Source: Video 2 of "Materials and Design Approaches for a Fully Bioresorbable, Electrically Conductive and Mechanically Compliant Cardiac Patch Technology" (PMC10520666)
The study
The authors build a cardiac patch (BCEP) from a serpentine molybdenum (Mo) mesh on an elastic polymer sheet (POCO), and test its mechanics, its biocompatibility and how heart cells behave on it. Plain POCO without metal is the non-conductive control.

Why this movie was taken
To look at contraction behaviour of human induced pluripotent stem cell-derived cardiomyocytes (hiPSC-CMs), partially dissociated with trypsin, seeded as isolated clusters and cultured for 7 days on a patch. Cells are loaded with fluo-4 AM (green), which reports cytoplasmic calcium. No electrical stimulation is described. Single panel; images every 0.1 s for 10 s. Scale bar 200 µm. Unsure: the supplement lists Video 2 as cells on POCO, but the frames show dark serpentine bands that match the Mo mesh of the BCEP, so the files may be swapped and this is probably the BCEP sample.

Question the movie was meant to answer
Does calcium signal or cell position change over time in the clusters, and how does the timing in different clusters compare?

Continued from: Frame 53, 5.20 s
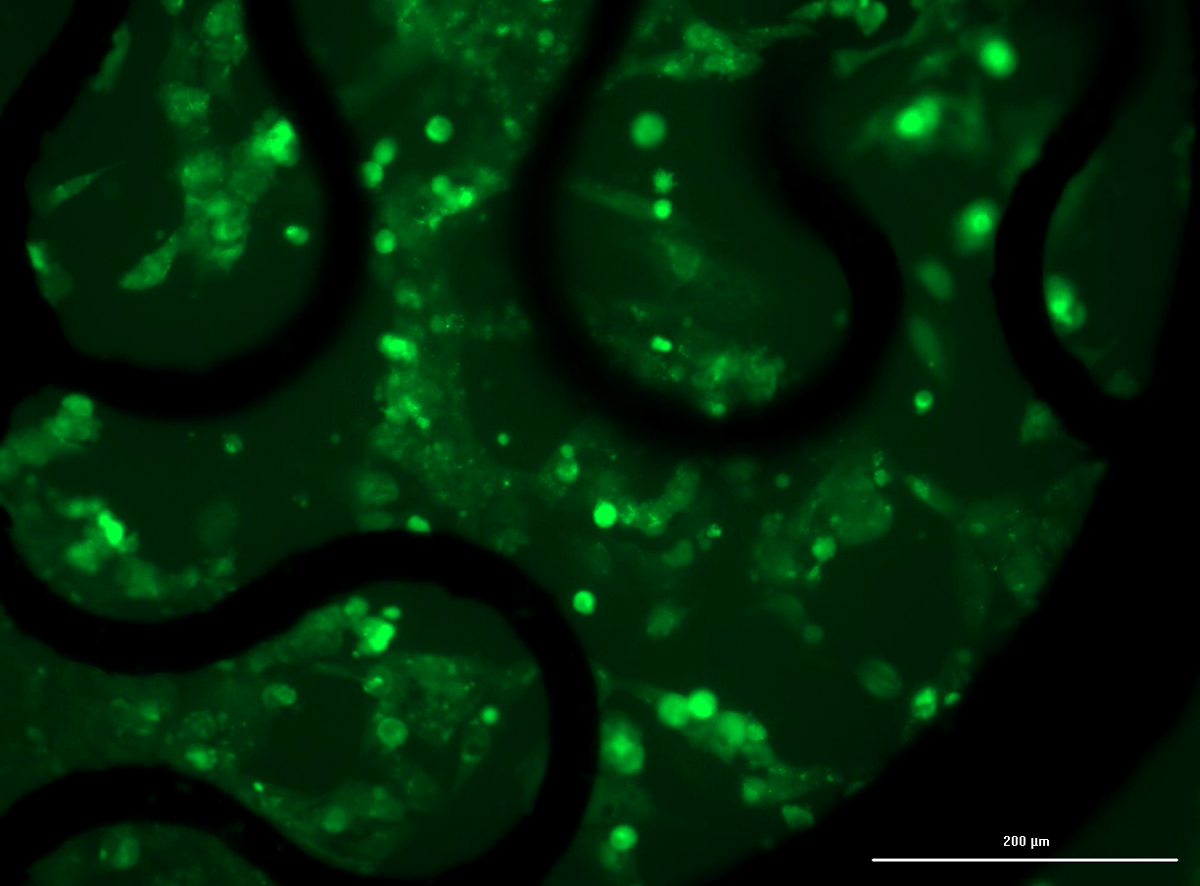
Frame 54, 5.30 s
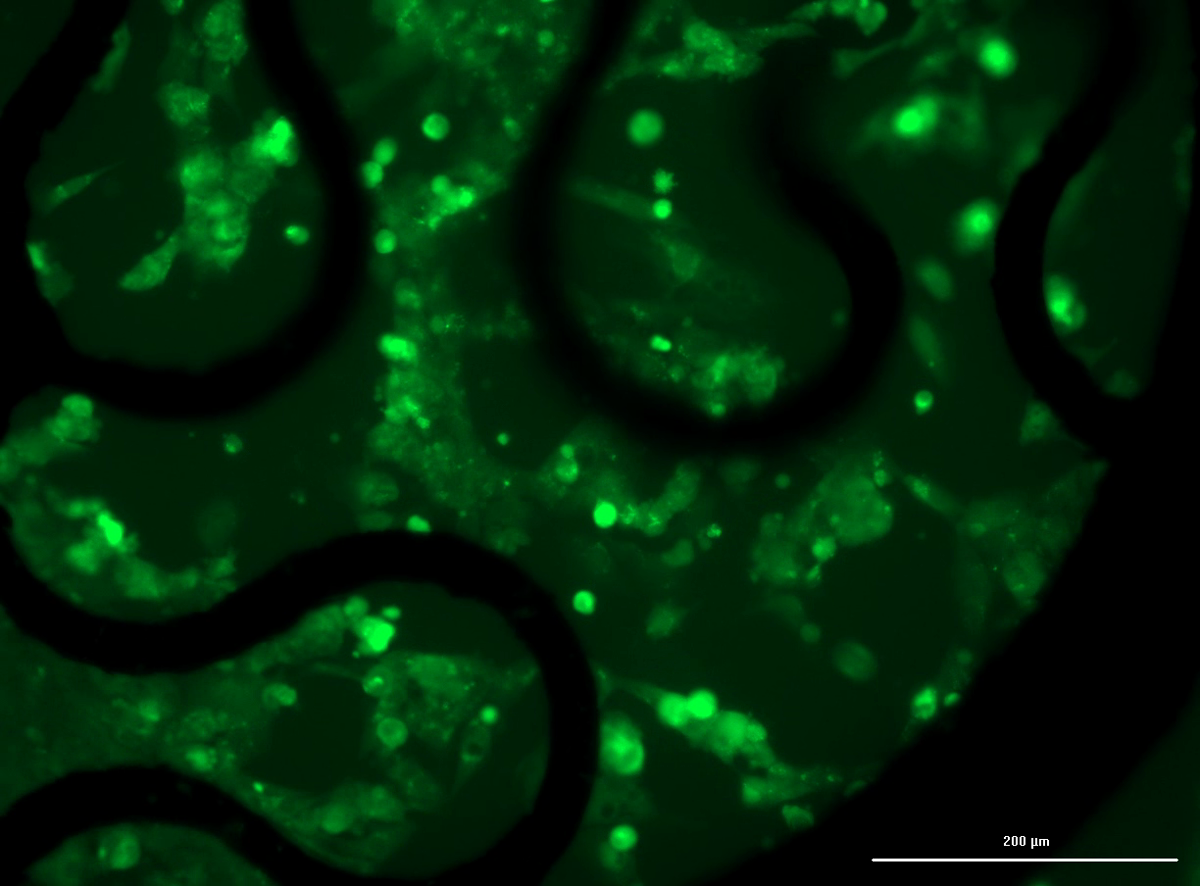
The attached cardiomyocytes fire a fifth time together, on schedule about 1.2 s after the fourth. Fluo-4 rises within one 0.1 s step in the upper-left aggregate, the central strip, the lower-left sheet and the rounded cluster near the solid edge, and also in the cluster inside the upper central loop and the chain of cells beside the lower band. Four successive intervals of about 1.2 s confirm a steady rhythm near 50 beats per minute. The rounded cluster has already gained about as much as in its previous beat, the upper-left aggregate only a little over half, so the aggregate again trails. In stem-cell-derived cardiomyocyte sheets, impulses travel at about 3.5 to 12 cm/s (PMC5339708), which would cross the distance between these two clusters in roughly 4 to 13 ms. A lag of a few hundredths of a second would mean a slower or more winding path here, but the pacemaker itself may lie outside the view.

The slender spindle cells barely change. A defocused loose cell near the solid edge moves about 20 µm while others shift only 2 to 3 µm, probably because it floats higher in faster-moving medium. Attached clusters do not clearly shorten, though tension would only just be starting.

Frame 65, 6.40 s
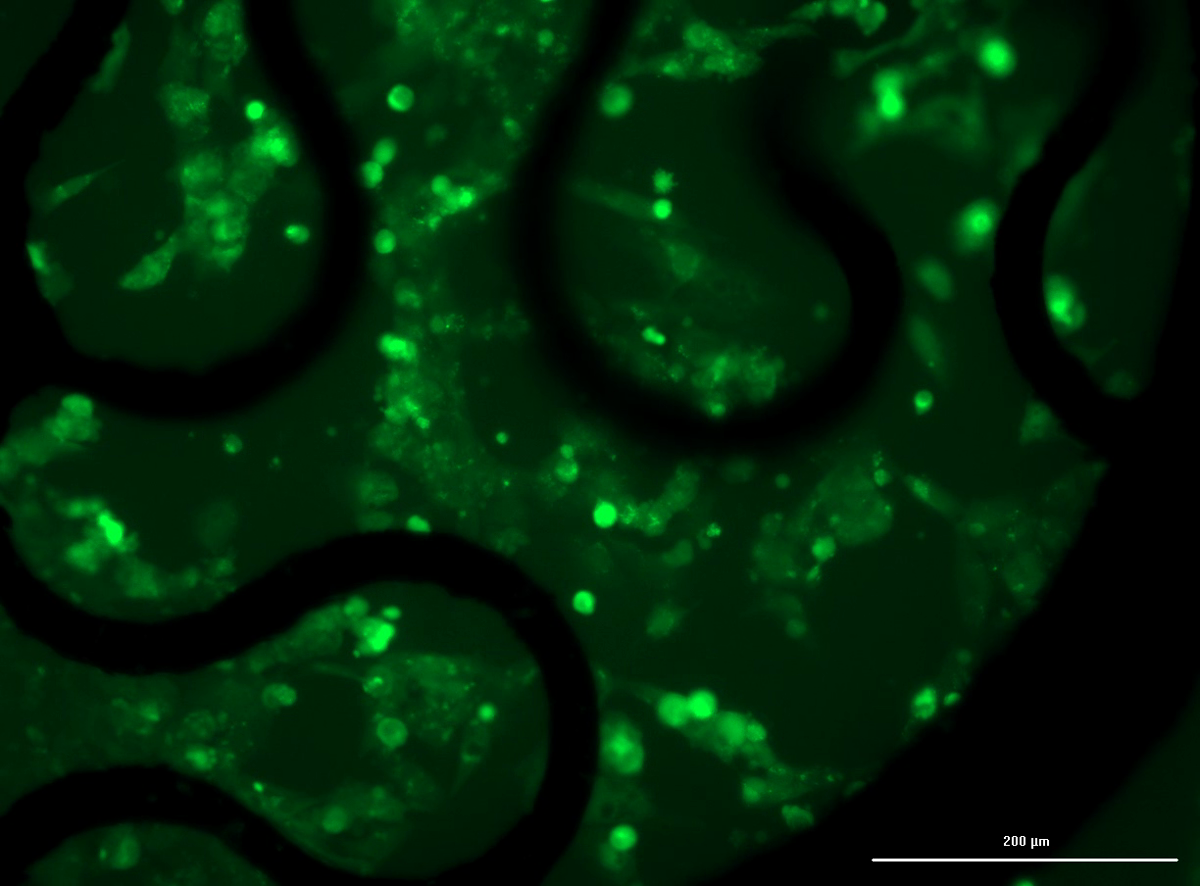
The attached cardiomyocytes clear the calcium of their fifth beat and return to diastole as a group. The rounded cluster near the solid edge drops fastest, losing most of its rise by 5.50 s, while the lower-left sheet, the upper-left aggregate and the cluster inside the upper central loop are still partly raised then; all fade slowly to near rest by 6.40 s. No sixth transient has clearly begun, though the rounded cluster may be just starting. At 1.1 s after the fifth onset, the next beat is due at about 6.5 s if the rhythm holds; a long pause would mean a missed beat or irregular pacemaking.

Loose cells drift about 25 to 30 µm the same way as before. One slides off the upper-left aggregate, so part of that aggregate's bright edge was an overlying cell, not calcium in attached myocytes. A small bright pair in the upper central loop shifts less than 10 µm, probably because it is tethered. The attached clusters hold their outlines, so relaxation, like contraction, is not visibly resolved.

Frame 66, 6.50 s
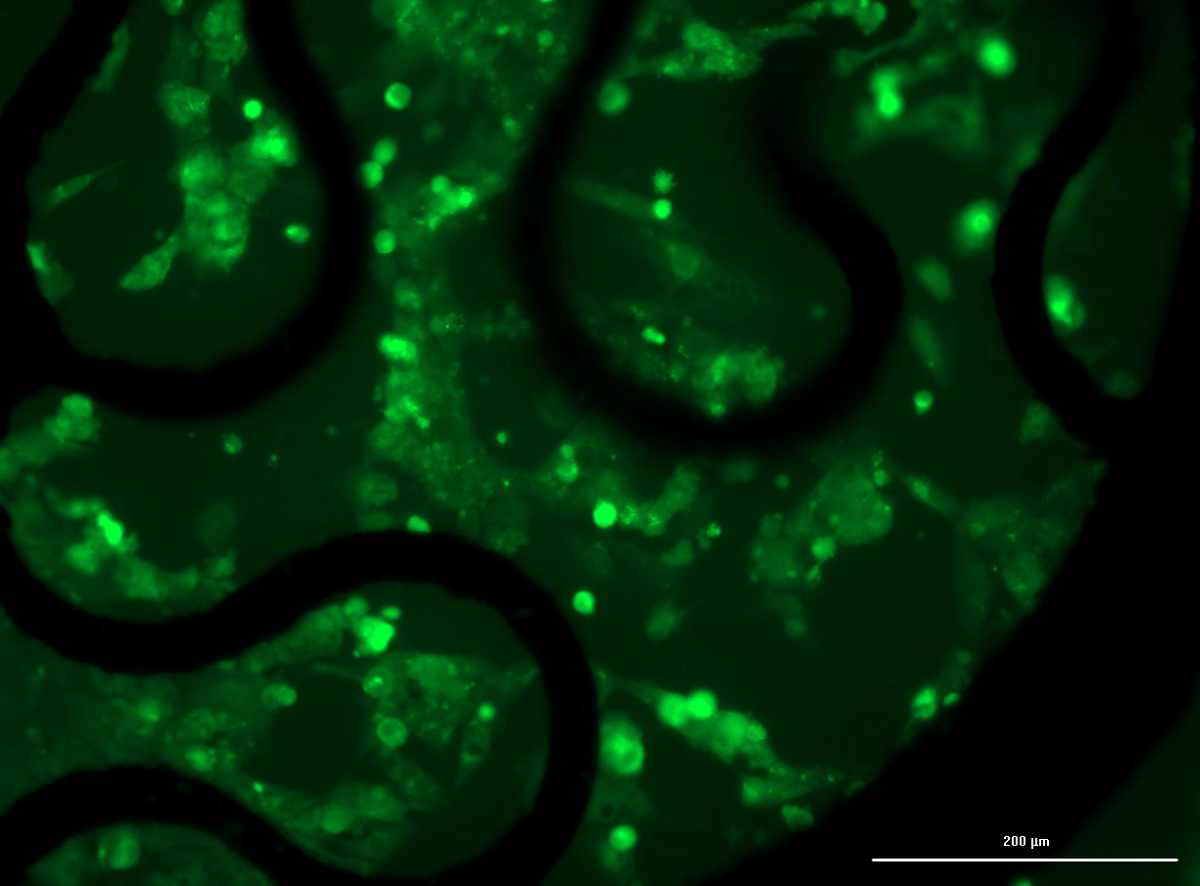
The attached cardiomyocytes fire a sixth time together, about 1.2 s after the fifth, so the beat due at the end of the last interval arrived on time. Within one 0.1 s step, fluo-4 rises in the upper-left aggregate, central strip, lower-left sheet, upper central loop and rounded cluster near the solid edge, while most isolated round cells and the slender spindle cell in the upper-left window barely change. Five successive intervals of about 1.2 s support one steady pacemaking source near 50 beats per minute.

Tapered cell processes in the lower-left sheet and in the chain beyond the lower band brighten together, facing each other across the band. They may belong to a hidden cellular bridge carrying the impulse, though their connection cannot be seen. Loose cells drift only 2 to 3 µm, and attached clusters show no clear shortening this early in the transient.

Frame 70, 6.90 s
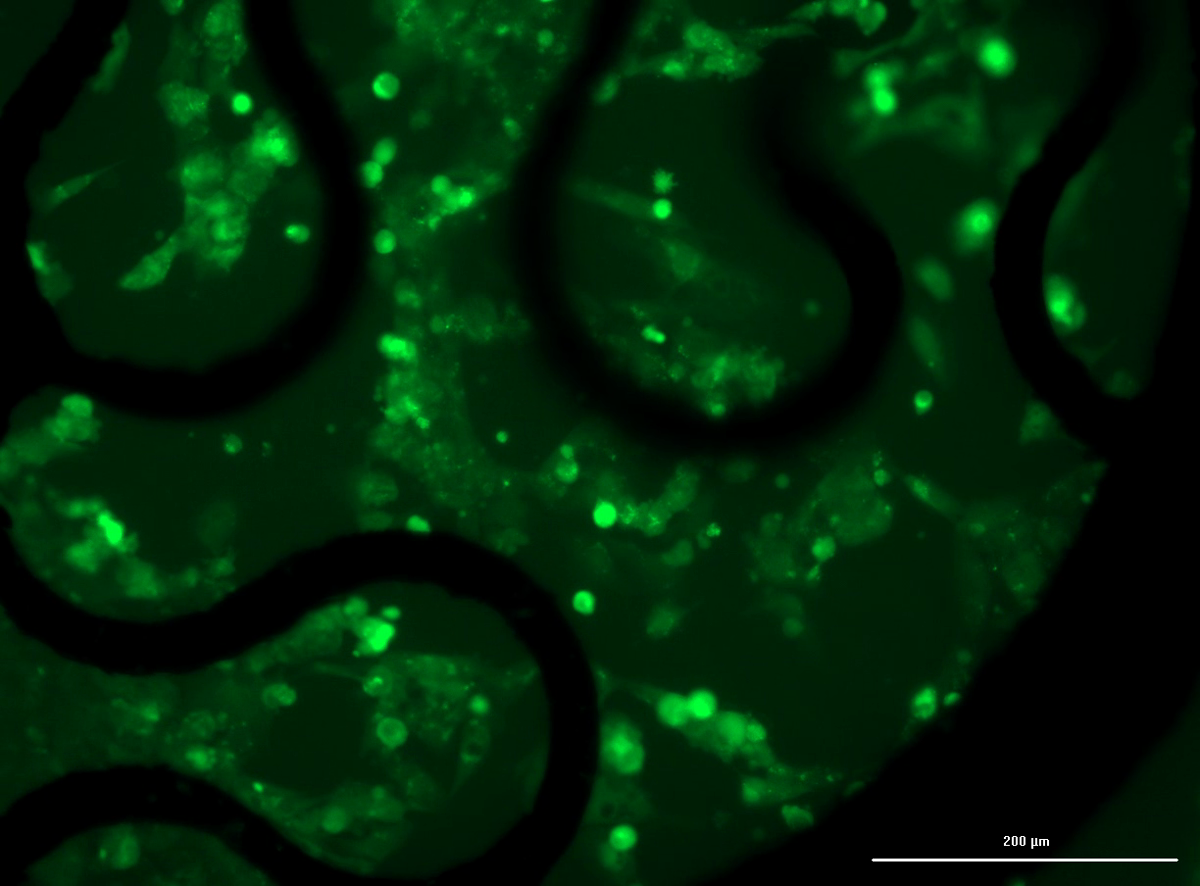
The attached cardiomyocytes clear the calcium of their sixth beat and head back towards diastole, at two different speeds. The rounded cluster near the solid edge has lost about half its rise by 6.60 s, while the upper-left aggregate and central strip are still near their peak and the lower-left sheet has lost about a quarter. By 6.90 s the rounded cluster is almost at rest and the lower-left sheet and upper-left aggregate are still falling. A later start in the upper-left aggregate and slower removal or longer depolarisation in the larger sheets could both contribute; fluo-4 cannot separate SERCA from sodium-calcium exchange. The tapered processes facing each other across the lower band fade together, which is consistent with a hidden bridge but does not prove one.

A faint, defocused loose cell sweeps roughly 75 µm over the central strip, while sharper loose cells move only about 5 to 10 µm, supporting faster flow higher in the medium. Its passage adds light beside the strip that is not a calcium response. The attached clusters keep their outlines as calcium falls, so any contraction remains too small to resolve.

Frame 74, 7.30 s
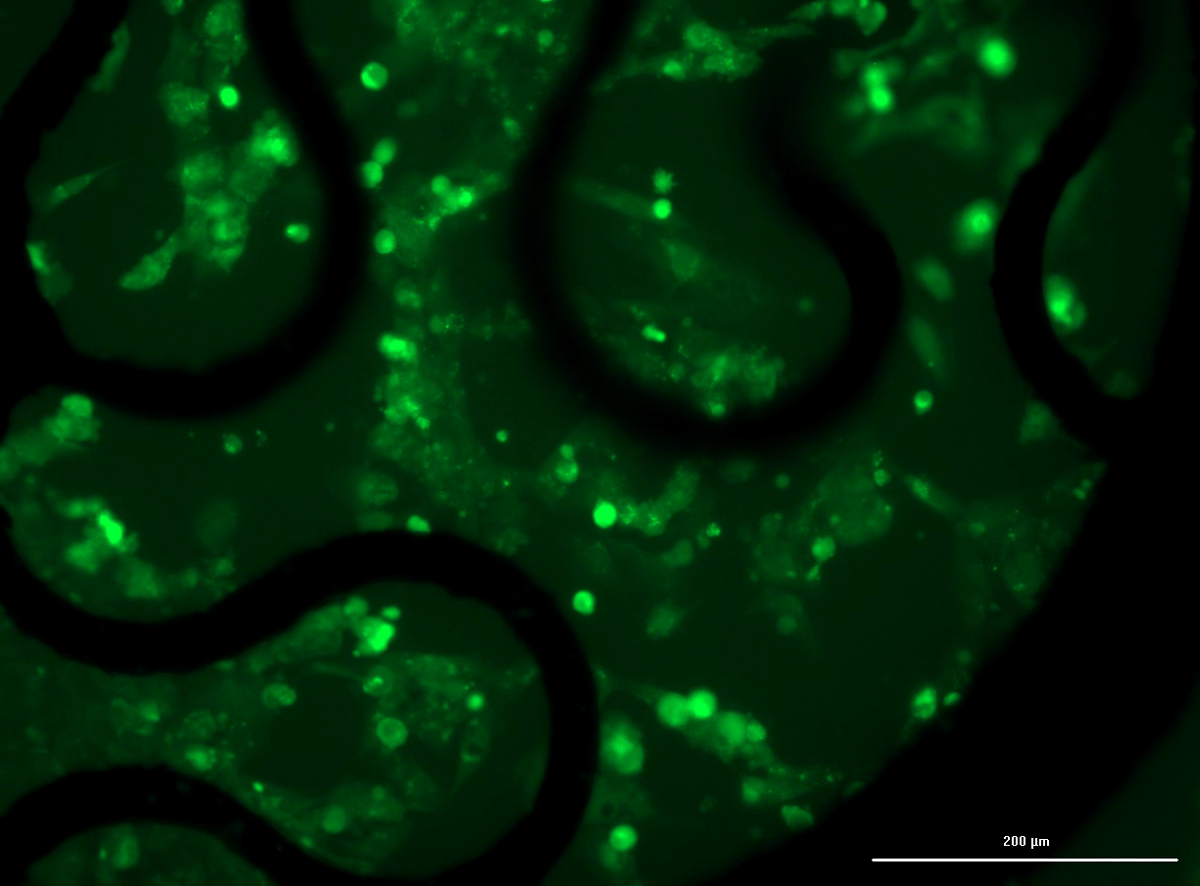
The attached cardiomyocytes complete recovery from their sixth beat and rest together in diastole. Fluo-4 fades a little further in the thin sheet along the solid edge, the rounded cluster beside it and the lower-left sheet, then nearly levels off by 7.30 s, the same slow tail that followed the earlier beats. No cluster fires early on its own. About 0.8 s after the sixth onset, pacemaking cells are probably depolarising slowly toward threshold, which fluo-4 cannot show; a rhythm of about 1.2 s predicts a seventh beat at about 7.6 to 7.7 s.

The faint, defocused loose cell travels another 70 µm, ending over the upper part of the central strip, where its added light again mimics a local calcium rise. It keeps about the same pace as during the early part of the transient, while sharper loose cells move about 10 µm. Flow therefore shows no obvious link to the beat, and attached clusters show no clear relengthening.

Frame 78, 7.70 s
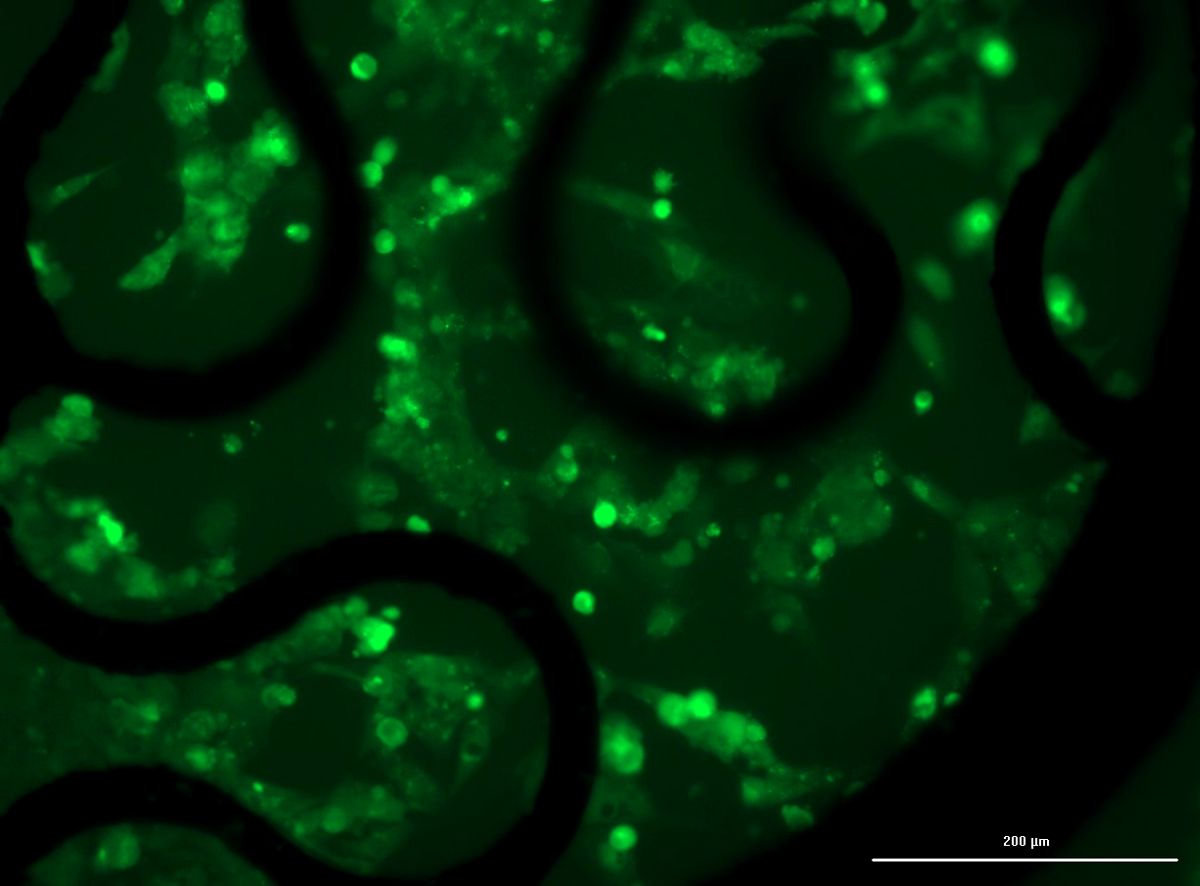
The attached cardiomyocytes fire a seventh time together, about 1.0 s after the sixth and slightly ahead of my prediction of 7.6 to 7.7 s. The clusters are still at rest at 7.40 s. Fluo-4 then rises by 7.50 s in the upper-left aggregate, central strip, lower-left sheet, rounded cluster near the solid edge and the cells below the lower band, and by 7.70 s is fading but still raised. The five earlier intervals were all close to 1.2 s, so this early beat is more than sampling scatter would easily give; the pacemaking cells probably reached threshold sooner. Over the seven beats the rate averages about 52 per minute. Even the earlier beat is shared across windows, which again favours coupling over independent clocks.

The slender spindle cell in the upper-left window stays dim. Loose cells drift only about 10 µm in the same direction through rest and upstroke, while the attached clusters show no clear shortening, so the calcium release still has no measurable mechanical counterpart.

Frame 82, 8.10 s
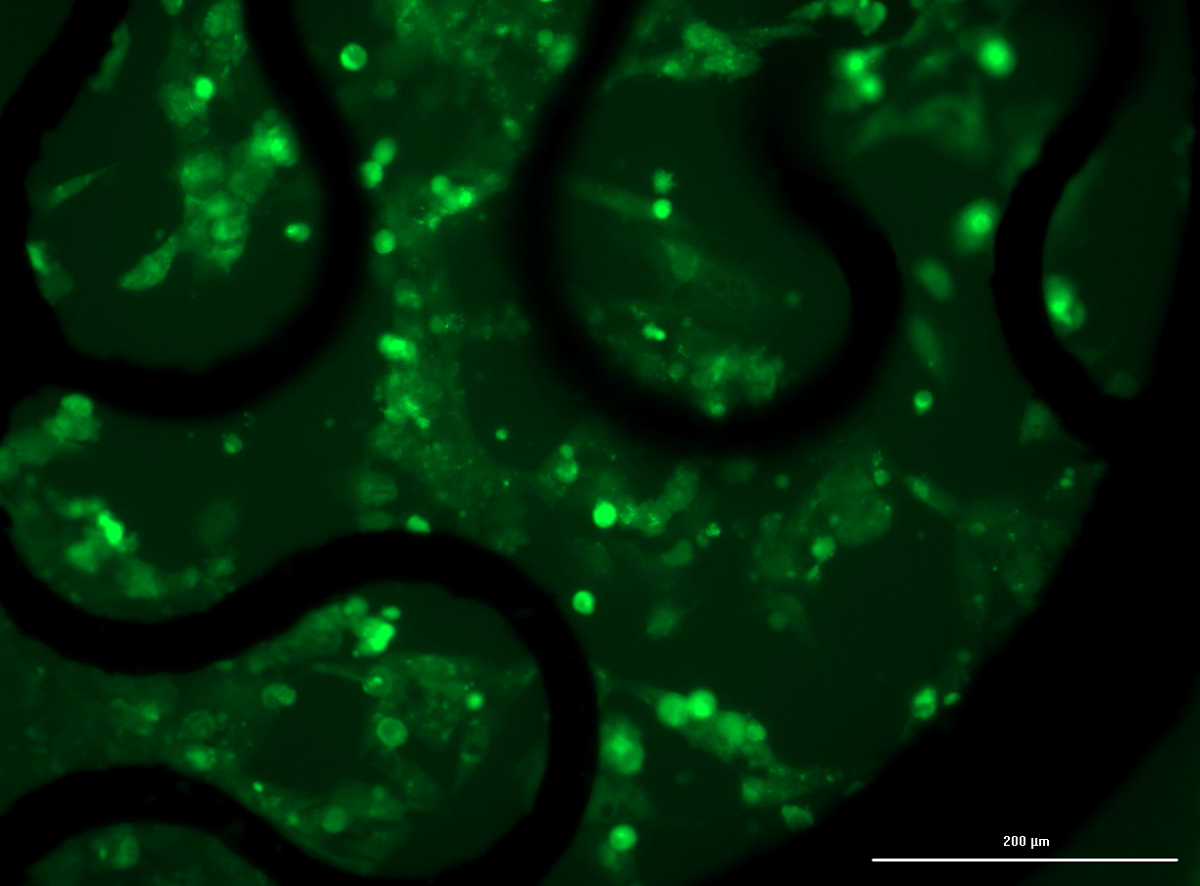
The attached cardiomyocytes clear the calcium of their seventh beat together and return toward diastole. Fluo-4 fades by 8.10 s in the lower-left sheet, the central strip, the rounded cluster near the solid edge and the thin sheet beside it, and in the upper-left aggregate. Recovery after the slightly early beat therefore looks as complete as before, and no cluster fires out of turn. With onset near 7.5 s, intervals of 1.0 to 1.2 s put the eighth beat at about 8.5 to 8.7 s.

In the central strip, diffuse cytoplasmic signal falls while small bright puncta persist and stand out more clearly. These are probably dye trapped in organelles, which is common with AM-ester loading, or debris; either would add steady light and make the calcium swing look smaller than it is.

Loose cells drift about 8 to 10 µm in the same direction, while attached clusters show no measurable relengthening.

